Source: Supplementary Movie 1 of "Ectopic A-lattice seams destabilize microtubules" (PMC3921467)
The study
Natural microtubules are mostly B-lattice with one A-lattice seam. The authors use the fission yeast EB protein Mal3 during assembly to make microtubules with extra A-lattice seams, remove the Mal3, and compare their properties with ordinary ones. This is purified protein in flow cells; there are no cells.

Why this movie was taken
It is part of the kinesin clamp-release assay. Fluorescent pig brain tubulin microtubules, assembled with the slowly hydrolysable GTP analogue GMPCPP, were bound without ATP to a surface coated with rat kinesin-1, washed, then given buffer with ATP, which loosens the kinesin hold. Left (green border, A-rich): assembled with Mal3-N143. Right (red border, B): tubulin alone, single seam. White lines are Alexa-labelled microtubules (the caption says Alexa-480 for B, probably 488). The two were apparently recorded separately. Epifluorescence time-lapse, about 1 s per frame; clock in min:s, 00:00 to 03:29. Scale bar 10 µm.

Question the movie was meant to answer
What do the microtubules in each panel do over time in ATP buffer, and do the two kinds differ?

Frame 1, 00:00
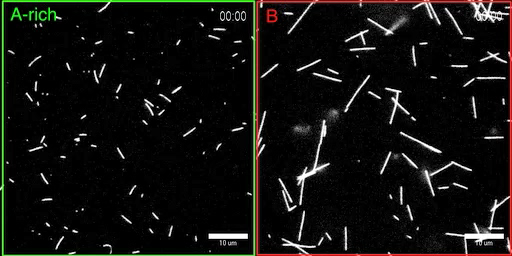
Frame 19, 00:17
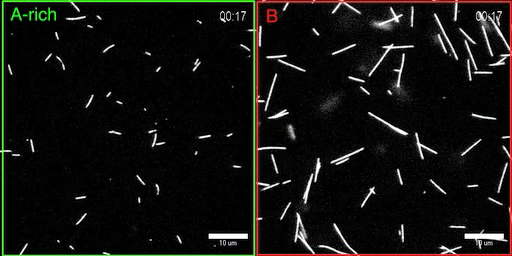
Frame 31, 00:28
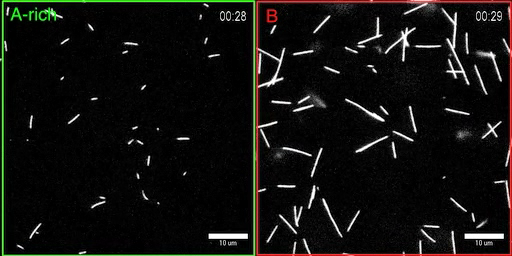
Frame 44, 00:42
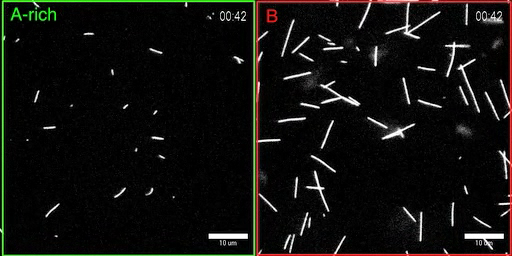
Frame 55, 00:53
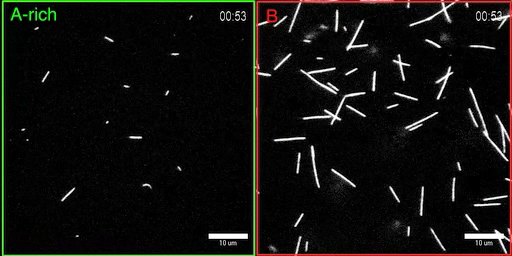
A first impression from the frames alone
A GMPCPP lattice disassembles at rates approaching those of GDP microtubules. Seen: shortening of about 0.15-0.35 µm/s, from both leading and trailing ends, while B microtubules made with the same analogue show no end shortening. Known: GMPCPP microtubules normally turn over very slowly, whereas GDP lattices shrink at rates of this order. Inference: lateral seam contacts may outweigh nucleotide state in setting stability. An alternative the notes did not consider is that Mal3, whose EB family is known to affect lattice compaction and GTP hydrolysis, hydrolysed some GMPCPP or left a compacted lattice before it was removed, so the difference may be nucleotide state rather than seam number.

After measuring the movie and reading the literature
Mal3-made GMPCPP microtubules shrink in sudden fast bursts
In this movie 34 of 63 tracked microtubules built with a nucleotide that normally keeps them stable, but assembled with the yeast protein Mal3, showed a stretch of shrinking faster than 0.1 µm per second, usually from one end; the paper already plots such rates, and neither movie nor paper can tell whether altered seams or an altered nucleotide state is the cause.

The cause of this shrinkage cannot be settled from the movies: no nucleotide content, seam number or lattice repeat is measured in them. What can be settled is that it is real and already published.

Microtubules made with GMPCPP should barely shrink. Those assembled with Mal3 do shrink here, and fast, but in bursts. After ATP loosens the kinesin hold they glide at 0.52 µm/s, and then one end retreats through the lattice. In 34 of 63 tracks a 6-s stretch exceeded 0.1 µm/s, in 24 it exceeded 0.2, and the maximum was 0.38; 29 showed none. Lengthening this fast is about fifty times rarer, and fluorescence falls with length. In 33 of 34 a single end was at work: the leading end slowed while the tail glided normally, or the reverse. Fifteen of the 34 were demonstrably stable beforehand; ten were already bursting when tracking began. Kymographs show bands that taper suddenly.

B microtubules have a median near zero. Their fastest apparent losses are exits from view, though 6 of 163 tracks remain unexplained and uninspected.

The reader's 0.15-0.35 µm/s is right for bursts but not typical: the whole-track median is about 18 nm/s, near the paper's 22.6. Faster shrinkage repeats with full-length Mal3 beside B microtubules in one chamber, -69 against -5 nm/s, although the burst pattern cannot be resolved there.

The paper reports episodic shrinkage with abrupt rate changes, shows it in Fig. 2b, plots rates to about 285 nm/s in Fig. 2e and infers weaker lateral contacts. Its GDP rates are 158.5 nm/s at free plus ends, 90.9 at minus ends and 55.1 after kinesin release; the median burst peaks here, 0.26 µm/s leading and 0.21 trailing, are higher. That comparison crosses species, as the GDP values are for yeast tubulin, and ATP levels differ; my gliding speeds are also lower than the paper's.

The paper's controls, in the parts read, address leftover Mal3, kinesin and protofilament number, not nucleotide content. Later work makes that matter: EB3 is reported to induce GMPCPP hydrolysis and compaction, giving GDP-like spacing, and Mal3 was present at 10-50 µM for an hour. Against it, that is EB3, and more Mal3 of the full-length kind gave lower peak rates. Variable seams and holes suit the authors' patches, but occur without Mal3 too.

I rate the two explanations about equal; they may act together. The reader's proposed nucleotide measurement and Mal3 add-back would separate them.

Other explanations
1. EB-driven GMPCPP hydrolysis or compaction during assembly. For: a 2018 review states EB3 induces GMPCPP hydrolysis leading to compaction; EB3-GMPCPP rise 81.71 Å against 83.95 for GMPCPP and 81.76 for GDP; Mal3 at 10 or 50 µM, 60 min, 37 °C with about 1 µM tubulin. Against: mammalian EB3, not Mal3; nucleotide content not measured; uniform hydrolysis would not give the long stable phases seen in 15 of 34 bursting tracks without extra assumptions (patches or caps); and Mal3FL at five times the concentration gave higher medians but lower peaks. About 0.4, overlapping with seams.
2. Kinesin pulling the lattice apart. For: surface kinesin-1 can split gliding microtubules (PMC5175155, abstract only). Against: B microtubules on kinesin mostly stay intact, in the same cell in Movie 2. It may reveal weak lattices but is not the difference. 0.05.
3. Residual Mal3. Against: washed out, and added Mal3 slows shrinkage. 0.03.
4. Thirteen protofilaments rather than a mixture. The authors reject it because many B controls would have 13 too. 0.05.
5. Imaging artefact. Against: one end retreats while the other glides normally, and intensity falls with length. Below 0.02. Frame 133 is briefly out of focus in the A-rich panel, too short to matter.

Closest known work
Nearest: PMC3921467, the source (opened): same microtubules, rates, episodic phases and lateral-contact reading. What is left is only the untested nucleotide or compaction alternative and the comparison with GDP rates.
PMC6281474 (opened, passages): review stating EB3 induces GMPCPP hydrolysis and compaction; EB3 rather than Mal3, structure rather than shrinkage.
PMC8764682 (opened, passages): compacted EB3-GMPCPP lattice; saturating EB3 compacts lattices whether or not the nucleotide can be hydrolysed; in the passages read, cites Katsuki (ref. 12) among papers on the seam as a weak point.
PMC5727398 (opened, passages): Mal3-143 co-polymerised with S. pombe tubulin and GTP or GMPCPP; B-lattice; yeast rather than pig tubulin.
PMC9788831 (opened, passages): variable seams and holes along pig GMPCPP microtubules; no Mal3 or shrinkage in the passages read.
PMC5175155 and PMC7423891 (abstracts only): kinesin splitting of microtubules; GMPCPP islands and depolymerisation.

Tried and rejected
First object counts were contaminated by the panel label and, in late A-rich frames, by noise; labels, clock and scale bar were then masked. Whole-track fits mix long stable times with short bursts, so 6-s windows with merge filters were used. The five fastest B 'shrinkages' were exits; six smaller ones were left uninspected. Movie 2 window extremes are too coarse to use: they reach -586 nm/s even in a B track. The excess of leading-end bursts, 19 against 14, is too weak to claim, and calling the leading end 'minus' rests on kinesin-1 polarity, not on a marker.

